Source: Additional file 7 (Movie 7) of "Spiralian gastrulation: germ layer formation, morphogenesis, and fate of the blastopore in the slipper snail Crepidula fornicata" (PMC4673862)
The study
The authors use lineage tracers and live imaging in embryos of the slipper snail Crepidula fornicata to follow small animal-side cells (second and third quartet micromeres) around the blastopore, the site where endoderm and mesoderm precursors are internalised, and to learn which tissues they form.

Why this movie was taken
It is one of three movies of cells near the blastopore, particularly descendants of micromeres 3a2 and 3b2. A live, otherwise untreated embryo was injected as a zygote with mRNAs for the microtubule marker ensconsin-GFP (EMTB, green) and histone H2B-RFP (nuclei, shown yellow). Single panel, ventral view; anterior is probably up, but this is not stated for this movie. No clock or scale bar is printed. Frame interval is not given for this file; time-lapses in the paper used 5–10 min. The staging table places the first matching figure panel at about 91 h after fertilization and later ones at about 110–130 h, near 20 °C. Microscope type is not stated for this movie.

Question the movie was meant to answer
How do the cells around the blastopore behave during gastrulation, in shape, division and position?

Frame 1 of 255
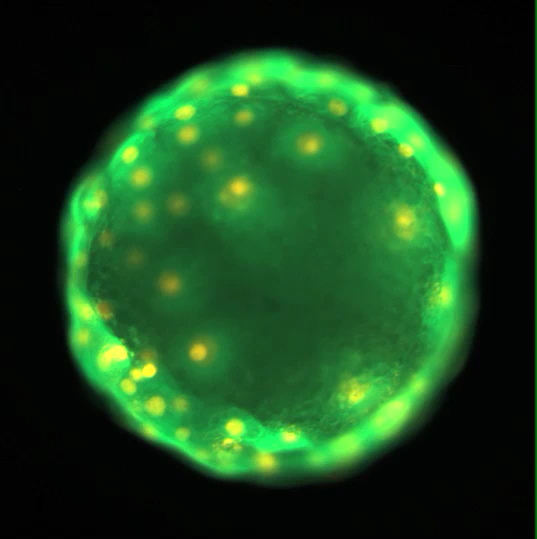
The embryo is midway through gastrulation by epiboly, with its thin sheet of small micromere descendants still short of enclosing the big yolky cells. In snail embryos of this type, an animal cap of micromeres divides and spreads vegetally over the macromeres and their large vegetal daughters, which become endoderm; the sheet's free edge is the lip of the blastopore. In *Crepidula*, mesoderm comes from the 4d lineage and from third-quartet descendants near the lip, including 3a2 and 3b2, and the closing blastopore marks the site of the mouth.

Here the ventral face is still mostly yolky territory. Its cells are dim because yolk displaces the cytoplasm that carries ensconsin-GFP, and their widely spaced H2B-RFP nuclei sit in small islands of clearer cytoplasm. The rim is brighter, with yolk-poor cells and closely spaced nuclei. Smaller nuclei extend further inward on one side, so the edge may be advancing unevenly, although some could lie beneath the surface. A cluster of compact, intense nuclei near the rim could be dividing or dying cells; one frame cannot tell.

The movie can test whether lip cells close the gap by stretching, dividing, rearranging or moving inside. Without lineage dye, I cannot yet identify 3a2 or 3b2 descendants.

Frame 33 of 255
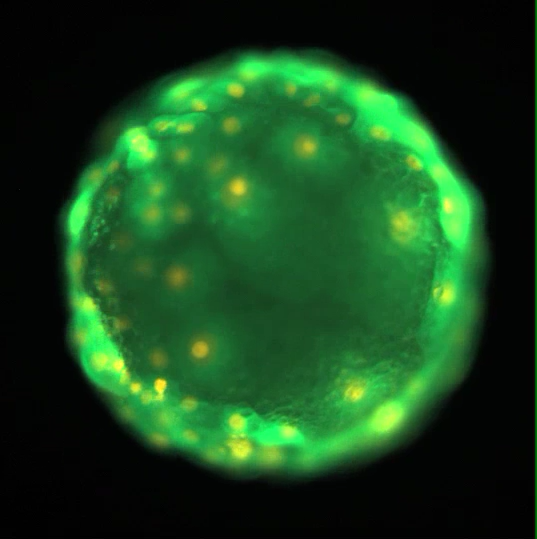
The micromere descendants on the upper-left side of the lip have gone through a burst of mitoses, while the yolky cells' nuclei barely moved and none clearly divided. At least three neighbouring cells rounded up within a few frames of each other: ensconsin-GFP concentrated into spindles flanking condensed H2B-RFP plates, and smaller separated nuclei followed. Other cells around the margin divided too, including one at lower left whose plate split into two nuclei. Division timing therefore looks loosely coordinated locally, perhaps because these cells are close relatives.

The lip gained cells but advanced little, so mitosis is probably supplying cells for later spreading rather than pushing the edge directly. One new pair of nuclei now lies in a narrow profile along the edge, as expected if the lip is stretched along its length.

The brightest compact body at lower left stayed smooth and round across the interval, far longer than a normal mitosis if frames are 5–10 min apart. A neighbour in the same cluster, though, condensed into an irregular bar and came apart within about eight frames, as a dividing cell would. The cluster therefore probably contains living cells; whether its brightest members are crowded interphase nuclei or dying ones is still open.

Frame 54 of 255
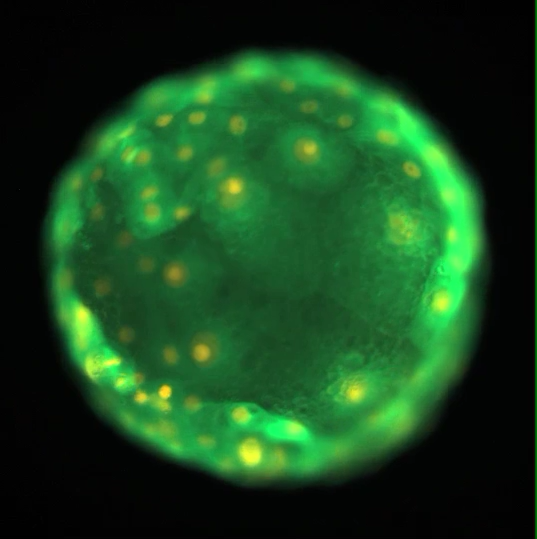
The upper-left lip is moving from dividing to re-spreading. The rounded cell there completed mitosis: its chromatin resolved into two neighbouring interphase-looking nuclei, while a bright ensconsin-GFP streak persisted beside them, probably bundled microtubules left from the spindle midzone. The daughters then flattened back into the sheet, consistent with division supplying cells that spread afterwards.

Just inward, a tongue of small cells now has a distinct edge over the yolk. Its nuclei scarcely shifted, so this is probably flattening or a focus change rather than much advance. The edge does support my earlier guess that some inner nuclei belong to an unevenly extended sheet; the dimmer nuclei beyond it could still be deeper.

At the opposite lip, one cell remains drawn out along the margin, and the edge beside it bulges slightly inward. A bar of condensed H2B-RFP at lower left suggests a new metaphase. The brightest compact body nearby stays rounded and does not obviously break up, so it gives no clear sign of either division or death, while the yolky cells' nuclei stay nearly stationary.

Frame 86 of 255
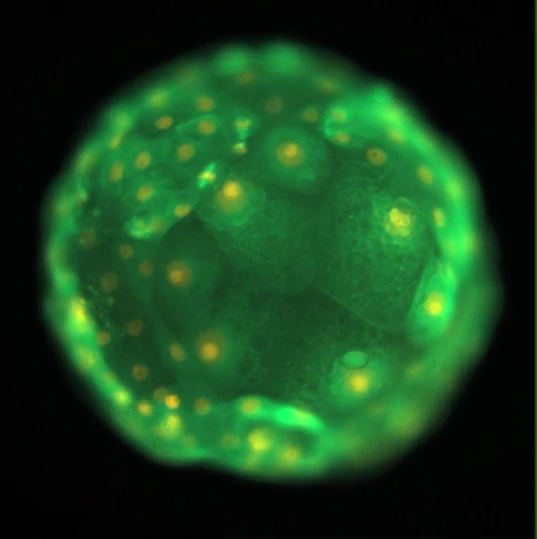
Mitosis has spread to other parts of the lip and is now joined by real cell movement. At the tip of the inner tongue, one cell rounded, condensed its chromatin, divided and began to re-flatten. On the upper-right lip, another cell aligned an H2B-RFP plate in an ensconsin-GFP spindle, separated its chromosomes and rebuilt two interphase nuclei. Two more cells then entered mitosis between these regions: one is now in anaphase or telophase, the other near metaphase. The staggered order argues against one synchronous wave.

The upper-right nuclei also moved inward and along the lip toward the top, much farther than the yolky cells' nuclei. Whole-embryo rotation alone would not do this, so these cells are probably migrating or being pulled within the spreading sheet.

The metaphase cell beside the upper-left yolky nucleus came from one of the inner dim nuclei, strengthening its membership in the micromere sheet. The compact lower-left bodies remain condensed, and no yolky cell clearly divided.

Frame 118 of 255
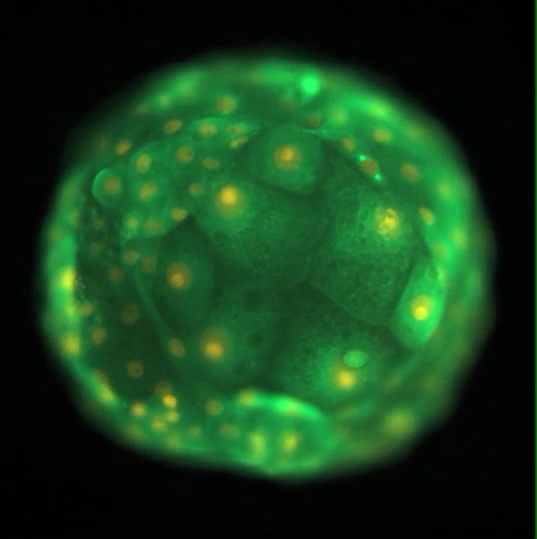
The upper-left lip cells are returning from division to spreading, while new mitoses begin elsewhere. The inner metaphase cell separated its chromosomes within about five frames. Its daughters, and those of the neighbouring late-mitotic cell, rebuilt flattened nuclei near the edge as their spindle ensconsin-GFP faded, so both divisions kept cells within the sheet. Farther out among the dim left-hand cells, another cell passed through anaphase and left two nuclei, showing that this population is also proliferating.

On the upper-right lip, one cell is in prophase or prometaphase: two bright ensconsin-GFP asters flank its nucleus. They lie nearly parallel to the margin, so the division should add cells along the lip if the spindle does not turn.

The right-hand lip cells and some yolky nuclei shifted inward together, while left-hand yolky nuclei barely moved. This suggests uneven narrowing, though slight rotation could contribute. A drawn-out profile now borders a left yolky cell, perhaps a stretched micromere descendant. Compact lower-left bodies persist.

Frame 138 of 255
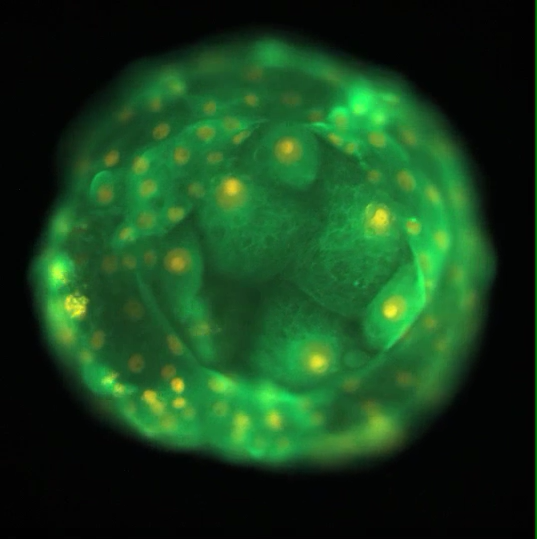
The blastopore is narrowing unevenly as lip cells spread and divide. The lower-right lip now forms a thin, taut, nearly continuous edge around the yolky cells, with previously indistinct nuclei visible behind it. The right-hand yolky nuclei moved inward, while the upper-left lip advanced little; the lip may be pushing or pulling yolky cells as well as covering them, though rotation and a slight focus change may add to this.

The upper-right cell did divide along the margin. Its H2B-RFP formed a plate, separated between the two ensconsin-GFP poles, and left daughters in line along the lip. A cell behind the upper-left lip divided over the same period, so proliferation extends beyond the edge.

One lower-left yolky cell entered mitosis, the first of these large cells seen to do so here. At frame 133 an ensconsin-GFP aster stood on each side of its nucleus; a frame later the round nuclear outline was breaking up, and by 135 a long spindle had formed, with a faint H2B-RFP plate across it by the end. One pole points toward the left yolky cell and the other toward the lower lip. Speckled chromatin brightened abruptly at the left margin, from condensation, fragmentation or a focus change; the compact bodies nearby persist.

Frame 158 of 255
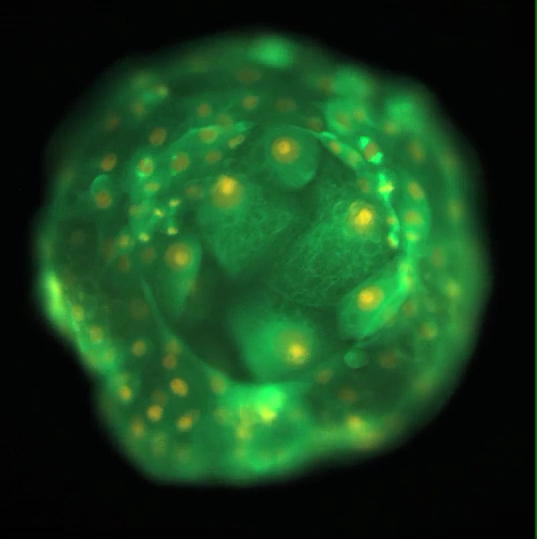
The lip has entered its most concentrated round of mitosis so far, in two patches on opposite sides of the blastopore. In the upper-left tongue, one cell built paired asters, then neighbours followed within a few frames; several paired chromatin masses now sit beside bright ensconsin-GFP. On the right lip, one cell divided first, then cells higher along that edge entered mitosis, one with asters still flanking its nucleus. These facing patches could be corresponding third-quartet lineages, perhaps including 3a2 and 3b2, but identity remains a guess.

The right-hand lip and yolky nuclei again shifted inward more than those on the left. The lower-left yolky cell went through anaphase: its faint plate held until about frame 148, then two chromatin masses moved apart by 151, one to the side of the left yolky cell and one toward the lower lip, where it faded from view. Loss of its nuclear outline to chromosome separation took about 15 frames.

The lower-left flank bulged as its compact bodies spread into separate, oval nuclei, so many are probably living, previously crowded cells. The large speckled body at the left margin hollowed into a ring and disappeared within about three frames, with no plate or spindle following. That argues against ordinary prophase; a body breaking up or leaving the focal plane would fit.

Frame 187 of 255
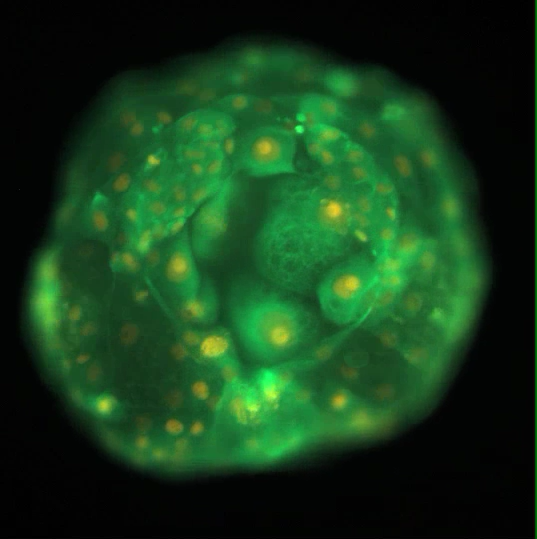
The two facing lip patches pass through their mitotic peak together and become dense fields of small cells. Dividing figures were most numerous on both sides at about frames 158–169. Two early plates on the right lip split at about 163–164 and two in the upper-left tongue at about 166; others followed on each side, the last tongue plate splitting near 182, so neither patch simply leads. Most cells then lost spindle ensconsin-GFP and flattened, with the right patch now reaching inward beside a yolky nucleus. Their matching behaviour strengthens, but does not prove, my guess that they include 3a2 and 3b2 descendants.

The yolky cell beside the left tongue entered mitosis: an aster appeared next to its nucleus at 176, the round outline was gone by 178, and a long spindle now lies along the tongue's edge with chromatin midway. The rest of the cell dimmed as microtubules gathered, so the dark gap beside it need not mean sinking. A small nucleus beside the left yolky cell is one product of the earlier yolky division. A large lumpy nucleus emerging at the lower-left lip lies near where the other chromatin mass faded and may be its sister, though a deeper cell rising into focus would look similar.

Left-flank plates separated into paired chromatin masses, further evidence that many cells there are alive and dividing.

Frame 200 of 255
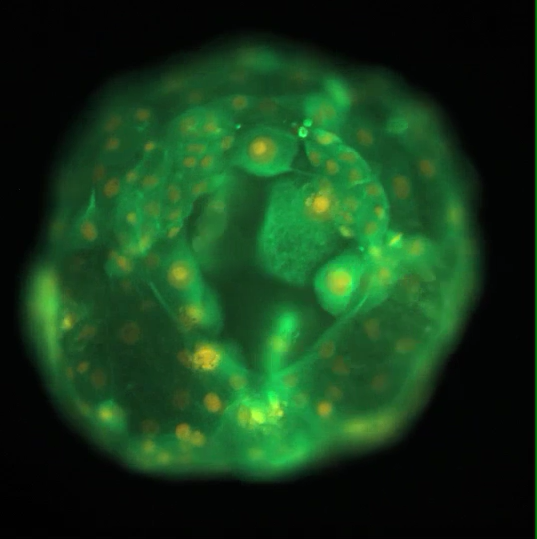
The yolky cells are dividing one after another as they are enclosed. The lower central one kept a round interphase nucleus until late in the interval, then brightened sharply around it; within about four frames the nuclear outline vanished and ensconsin-GFP formed an elongated spindle with a compact H2B-RFP mass midway along it. As microtubules concentrated there, the surrounding yolk dimmed. The spindle points toward the lower lip, so daughters would probably separate toward and away from the edge. Beside the left tongue, the earlier spindle kept its chromatin midway until about frame 198, then two pale masses began to separate along it, some 20 frames after its nucleus broke down. The yolky cell on the right has rounded and gathered ensconsin-GFP around its nucleus, probably approaching mitosis.

Among lip cells, a plate in the upper-left tongue split, and a new spindle formed on the right lip, but most cells are in interphase and flattening. The right patch again shifted slightly inward. The large lower-left nucleus brightened but stays lumpy and undivided. The big upper-right yolky cell also has a lobed interphase nucleus, so this may be a daughter nucleus re-forming after the first yolky division; degeneration remains possible.

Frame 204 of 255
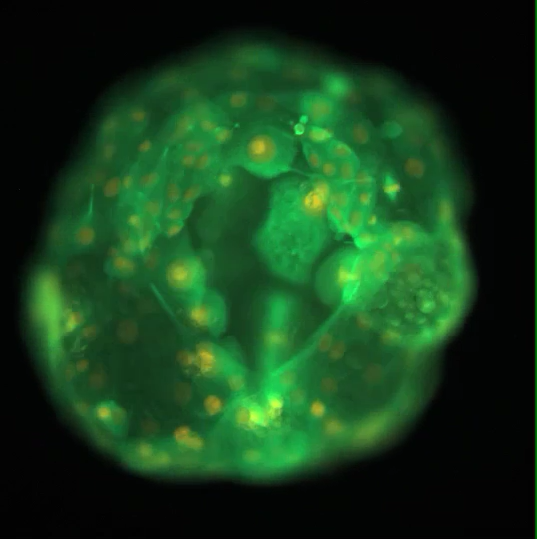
The right-hand yolky cell has entered mitosis. Its swollen nucleus lost its round outline within about two frames, H2B-RFP condensed, and ensconsin-GFP gathered into a spindle beside the lip, with a plate by the end. The lower central cell keeps its chromatin midway along its spindle, so it has not reached anaphase. The yolky cell beside the left tongue completed chromosome separation: its two chromatin masses reached opposite ends of the fading spindle, with the upper one still clear. At least three neighbouring yolky cells are thus in mitosis at once, at different stages.

Small cells divide faster: the right-lip plate separated into two masses, and a cell behind it went from interphase to metaphase in about three frames.

Meanwhile the right flank bulged, exposing coarse yolk granules, as the neighbouring lip patch narrowed and moved inward. A large yolky cell may be rounding or being squeezed outward; local injury or a deep cell rising into focus is also possible.

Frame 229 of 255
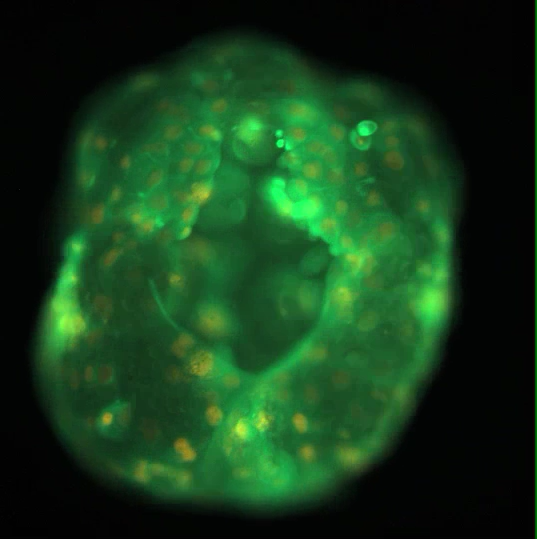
The yolky cells are completing a run of divisions below the lip, and the blastopore now looks like a recessed opening. The right-hand cell held its plate until about frame 215, separated its chromatin along the lip, and was split by a dark furrow by about 220. The lower central cell separated its chromatin at about the same time, one mass moving up and the other under the lower lip. The left yolky cell then lost its nuclear outline and formed a plate at 219–220. The top one followed a frame or two later, with chromatin held between two bright ensconsin-GFP poles.

The large upper-right yolky cell entered mitosis last. Ensconsin-GFP gathered around its nucleus, the outline disappeared at 226–227, and a bright curved spindle with chromatin midway now lies against the lip, among small cells that have also brightened and rounded. The yolky cells' apparent loss is therefore partly microtubules withdrawing into spindles; sinking or a focus change may add to it.

The two small-cell patches now face each other across a gap that has roughly halved near the top, while the lower lip forms a smooth, taut rim. Some right-lip cells formed plates too. The right-flank bulge flattened under a sheet with many nuclei, making lasting injury less likely. The embryo also lengthened slightly.

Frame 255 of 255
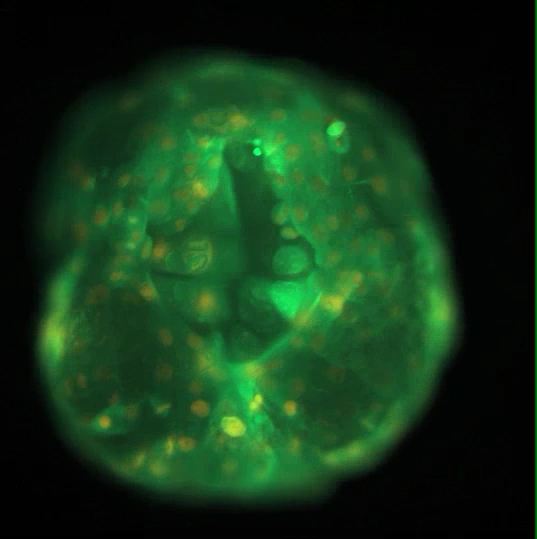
The blastopore has narrowed to a slit at its upper end, while its lower part stays broad over the yolky cells. Along the upper-right lip, the bright yolky-cell spindle faded from view within a few frames and a row of rounded small cells stood out in front of it, several with H2B-RFP nuclei. These cells then lost ensconsin-GFP brightness and settled against the edge, perhaps after a mitotic round or while rolling inward.

Two more yolky cells separated their chromosomes: the left one at about frame 231, leaving a small nucleus against the lower-left lip, and the top one at about 236–238, with one chromatin mass moving toward the upper lip. Yolky cells are visible again, with furrows between them. Two rounded cells beneath the right lip lie in line along it, as expected for daughters of the division seen there, though neither nucleus is clear. Their return suggests the earlier disappearance reflected mitosis and focus or tilt rather than permanent internalisation. A large, creased nucleus on the left has no spindle and is probably a re-formed daughter nucleus, although its parent cell is uncertain.

The embryo rounded up as its upper bulge subsided, and the lower lip barely advanced. Closure is therefore lopsided and unfinished at the end; the fates of 3a2 and 3b2 remain unresolved here.

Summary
In *Crepidula*, micromere descendants enclose yolky endodermal precursors by epiboly, and the sheet's free edge forms the blastopore lip. The interval is not given; at 5–10 min per frame, the movie spans about 21–42 h.

Between frames 1 and 54, small lip cells divided and re-flattened with little advance, leaving the yolky cells widely exposed. By frame 86, upper-right lip nuclei were moving inward, and by 138 the lower lip had become a thin, taut rim. Around frames 158–169, cell patches on opposite sides of the blastopore reached a mitotic peak together, then became dense fields of small cells. All seven yolky cells whose nuclei were visible in the opening entered mitosis in turn: one at about 134, the others between about 178 and 227. By frame 255 the patches faced each other across a narrow upper slit, while the lower opening stayed broad. Division probably supplied cells, while spreading and convergence narrowed the gap. The blastopore remained open.

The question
The movie answers this partly. Lip cells round up, divide and re-flatten within the sheet (frames 33–118, 158–187). Some stretch along the margin, and the lower lip becomes smooth and taut (86, 138, 200). The side patches gain cells and move toward each other, most strongly on the right at first, turning a broad opening into an uneven one with an upper slit (158, 200, 255). Other work describes narrowing from posterior to anterior, with cells intercalating across the midline at the posterior lip [PMC5603038]; if the lower lip is posterior, its advance here was small and intercalation was not resolved. Rotation and focus changes limit measurement. Lip cells were not clearly seen moving inside; rounded cells along the upper-right edge late on are only suggestive. Without lineage dye, 3a2 and 3b2 descendants and their fates cannot be identified.

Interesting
1. The facing patches divided at nearly the same time, with neither clearly leading (142–182). They may be matching lineages sharing a cell-cycle timer, or may respond to a common signal. Timing: fairly sure; cause: a guess. Dye single third-quartet cells and compare cycles after ablating one side.

2. Six of the seven yolky cells entered mitosis within about 50 frames as the opening narrowed (178–227). In the six seen to separate chromosomes, this came about 12–21 frames after loss of the nuclear outline, against roughly 6–9 for two lip cells. Each dimmed as ensconsin-GFP entered its spindle, so a darkening cell is not necessarily sinking. Timing could be intrinsic or triggered by crowding. Track all nuclei in three dimensions, then delay closure by laser-cutting the lip.

3. The lower lip stayed taut while the upper opening became a slit, and an ensconsin-GFP-rich wedge of cells persisted behind the lower lip (158, 200, 255). Endodermal descendants of 4d are known to stay beside the blastopore, just posterior to the future mouth [PMC3724503], so the wedge may include them. It may anchor or pull the rim, or may simply be thicker, yolk-poor tissue. The shape difference is clear; identity and mechanism are speculative. Label 4d, image actomyosin, measure recoil after cuts, and ablate the wedge.

